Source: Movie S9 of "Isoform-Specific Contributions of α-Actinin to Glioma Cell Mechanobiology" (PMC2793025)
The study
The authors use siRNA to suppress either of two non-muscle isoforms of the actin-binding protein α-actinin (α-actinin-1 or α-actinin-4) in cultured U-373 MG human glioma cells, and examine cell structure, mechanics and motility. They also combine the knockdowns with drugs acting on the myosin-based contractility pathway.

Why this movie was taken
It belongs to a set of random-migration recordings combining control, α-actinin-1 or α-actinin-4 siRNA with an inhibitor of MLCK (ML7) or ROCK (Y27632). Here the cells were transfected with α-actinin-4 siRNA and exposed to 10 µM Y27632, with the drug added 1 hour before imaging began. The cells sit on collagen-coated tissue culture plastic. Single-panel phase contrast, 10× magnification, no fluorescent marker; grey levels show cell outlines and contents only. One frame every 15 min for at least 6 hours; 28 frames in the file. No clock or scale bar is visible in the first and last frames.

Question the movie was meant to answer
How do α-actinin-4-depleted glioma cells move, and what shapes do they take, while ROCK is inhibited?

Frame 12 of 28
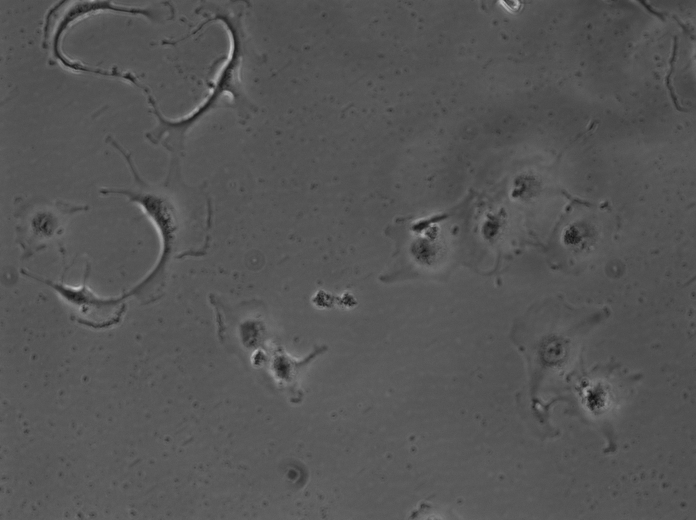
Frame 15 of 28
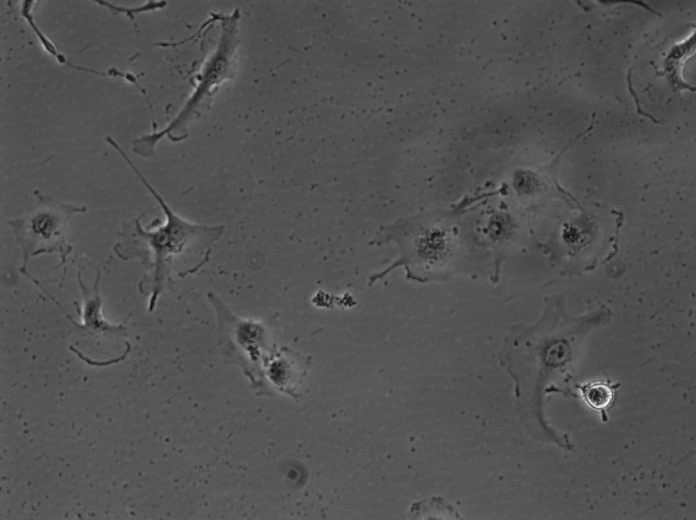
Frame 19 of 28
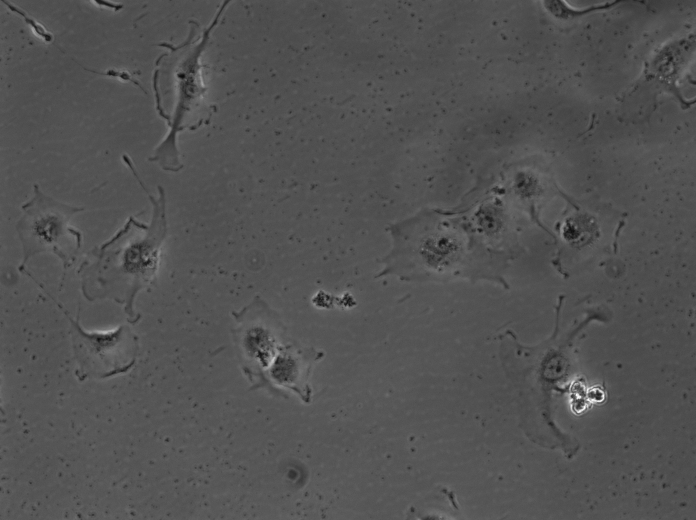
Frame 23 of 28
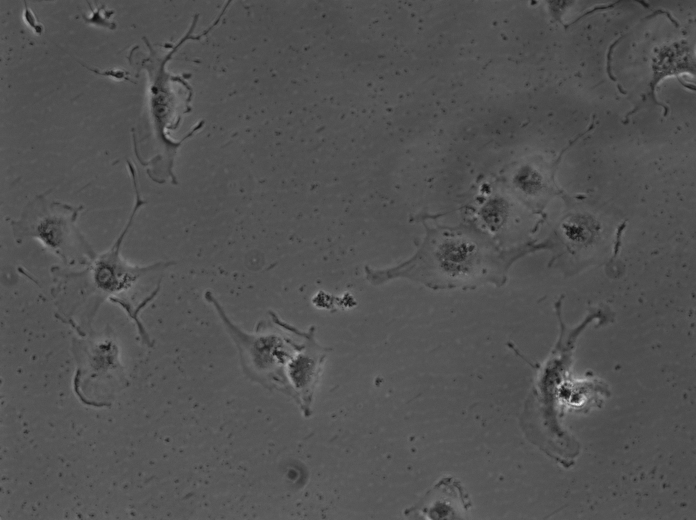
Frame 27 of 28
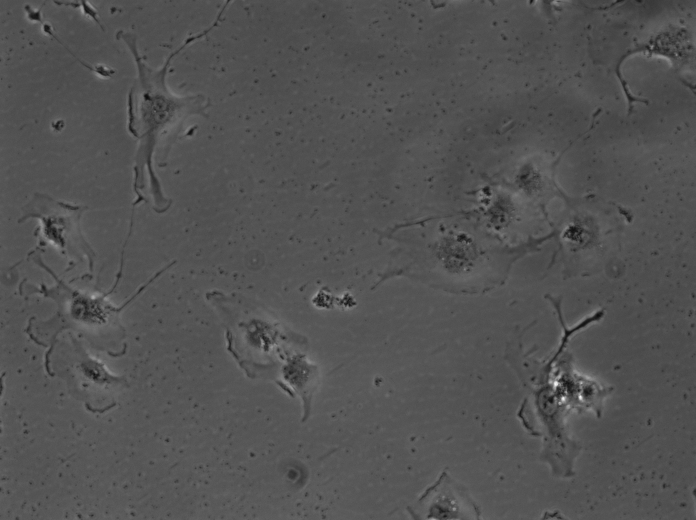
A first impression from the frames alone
Two separate cells reverse polarity through their own concave rears and travel back over ground they had left. Seen: both cells first move away from their partners as crescents with bright concave rears facing the gap (frames 8-12). The large left cell opens a lamella directly from that rear in frame 13, and its nucleus then travels back past its starting position by frame 28, recontacting its former neighbours. The upper-left cell straightens around frames 14-15, puts out a sheet toward the former gap (frames 16-19), and by frames 20-22 carries its bright concave rear on the opposite flank. The debris pair stays almost fixed from frame 11, so this is not stage drift. The notes describe the pieces but never call them a shared front-rear inversion. Established: ROCK and myosin II normally keep the rear non-protrusive. Inference: with ROCK inhibited, a rear may lose its inhibitory identity once its end anchors release and tension falls, so it becomes the most permissive edge. Attraction to matrix, footprints or membrane remnants left in the gap is an alternative.

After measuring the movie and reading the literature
Two crescent-shaped glioma cells turn back through rears
In one movie of glioma cells given a ROCK-blocking drug, 2 of 4 crescent-shaped cells followed pushed a sheet out of their hollow back edge and moved back that way; similar sheets, without a lasting turn-back, appear in other drug-treated cells, but whether the drug causes them is untested.

What cannot be answered comes first. The movies carry no signal for Rac, myosin or tension, there is one field per condition, and no blind reversal rate was measured. Why the rear protrudes, and whether the drug is needed, is untested.

What is seen is sound. In S9, 2 of 4 crescent cells followed put a sheet out of their hollow rear and moved back through it. Specks move by at most 1 px from frame 9 on, after shifts of up to 28 px earlier. The large left cell's nucleus goes 35 px outward and 121 px back, a 128° turn; the upper cell goes 42 px outward and 66 px back, a 150° turn. Two corrections: the large cell crosses the gap diagonally and does not retrace its path, and the upper cell's new rear sprouts a sheet in turn in frames 22-24, after which the nucleus nearly stalls. Both flanks protrude together for several frames, so this looks like competition more than one clean inversion.

Across the three Y27632 movies, 6 of 11 crescent cells followed made a clear rear sheet (S9 2/4, S7 3/5, S5 1/2), and 2 of 11 reversed, both in S9. Rear sheets therefore do not need α-actinin-4 loss; whether sustained reversal does is open. In drug-free S1, 0 of 2 made a clear rear sheet, but 6/11 against 0/2 is not a distinguishable difference, and one S1 cell lost and re-formed its front without any drug. Deep crescents were too rare in S1, S3 and S8 to make absence informative.

The proposed trigger, release of end anchors, is not always needed: in 3 of the 6 cells the sheet starts with tails or bridges attached. In the other 3 it is compatible or unresolved; in two of those a horn lets go or shortens in the same 15-min interval.

The best account, by inference and established knowledge, is that ROCK inhibition weakens suppression of rear protrusion and the rear occasionally wins. Footprint attraction and ordinary turning remain open, since every hollow rear faces ground just left.

Figure 5 plots only mean speed, and the text reports ruffles and trailing processes, not reversals. The nearest paper, PMC7380942, already shows competing lamellipodia and a protrusively active, unretracted tail with this drug. What is left is a small descriptive case: sheets starting inside an anchored concave rear, and two cells turning back through it.

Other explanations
1. Anchor release or a tension drop as the trigger (first reader): about 15%. Of the 6 cells with rear sheets, 3 start with tails or bridges still attached (S9 upper, S7 arch, S5 large), so visible anchor release is not always needed. For it: in the S9 large cell and the S7 left cell a horn releases or shortens in the same 15-min interval, and the S7 crescent is unresolved. Tension is unmeasured; a slack but attached tail is possible.

2. Footprints or pre-walked matrix: about 15% as the main cause. Every concave rear faces ground just left, so the geometry cannot separate it. The large cell's diagonal path is mild evidence against exact retracing only.

3. Ordinary turning, independent of the drug: about 15%. The S1 cell above re-forms its front without drug; no rate comparison was made.

4. α-actinin-4-specific effect on rear sheets: below 5% (seen in S5 and S7). But both sustained reversals are in the α-actinin-4 movie, so specificity of the reversal itself is untested.

5. Attraction or pulling by former neighbours: about 5%. The large cell recontacts its neighbours; the upper cell does not meet its partner.

6. Drift, focus or splicing: below 2%. The rivals overlap, so the figures need not sum to 1.

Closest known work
Nearest: PMC7380942 (relevant passages read). In MDA-MB-231 cells on collagen, Y-27632 gives multiple Rac1 centres, competing lamellipodia, an oscillatory centre in the tail and failure to retract the tail; it cites Worthylake and Burridge 2003 for competing lamellipodia. Same: drug, extra protrusive sites, retained tails. Different: other cell line; the authors say cells do not lose polarity and travel less. Left as new: only the description, in U-373 cells, of a sheet starting inside a deep concave rear, in 3 cells with tails still attached, and 2 cells moving back through it.

PMC8257581 (relevant passages read): cells reverse at the edge of their own footprint. Same: return onto pre-walked ground. Different: no ROCK inhibition. This is the footprint rival.

PMC8595366 (abstract opening only, a check, not opened): a strongly polarised neutrophil rear resists new inputs through myosin II.

PMC2793025 (source, passages read): ruffles and long trailing processes, no reversal.

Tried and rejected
Stage drift as cause (rejected). Exact retracing by the large cell (rejected). Visible anchor release as always required (rejected on 3 cells; 3 others unresolved or compatible). α-actinin-4 needed for rear sheets (rejected).

Not run: blind reversal rate or turn-angle statistics across conditions, needed for any claim about the drug; no reliable automatic tracking was attempted in these crowded unlabelled fields and the call limit is reached. Preference of rear over other edges, Rac or myosin state, and fresh against pre-walked collagen cannot be tested in these files. Kymograph lines in S5 and S7 were unclear and are not relied on. The crowded centre of S5 was not scored. S7 is out of focus in frames 11-13. Six searches were run; most hits were off topic.

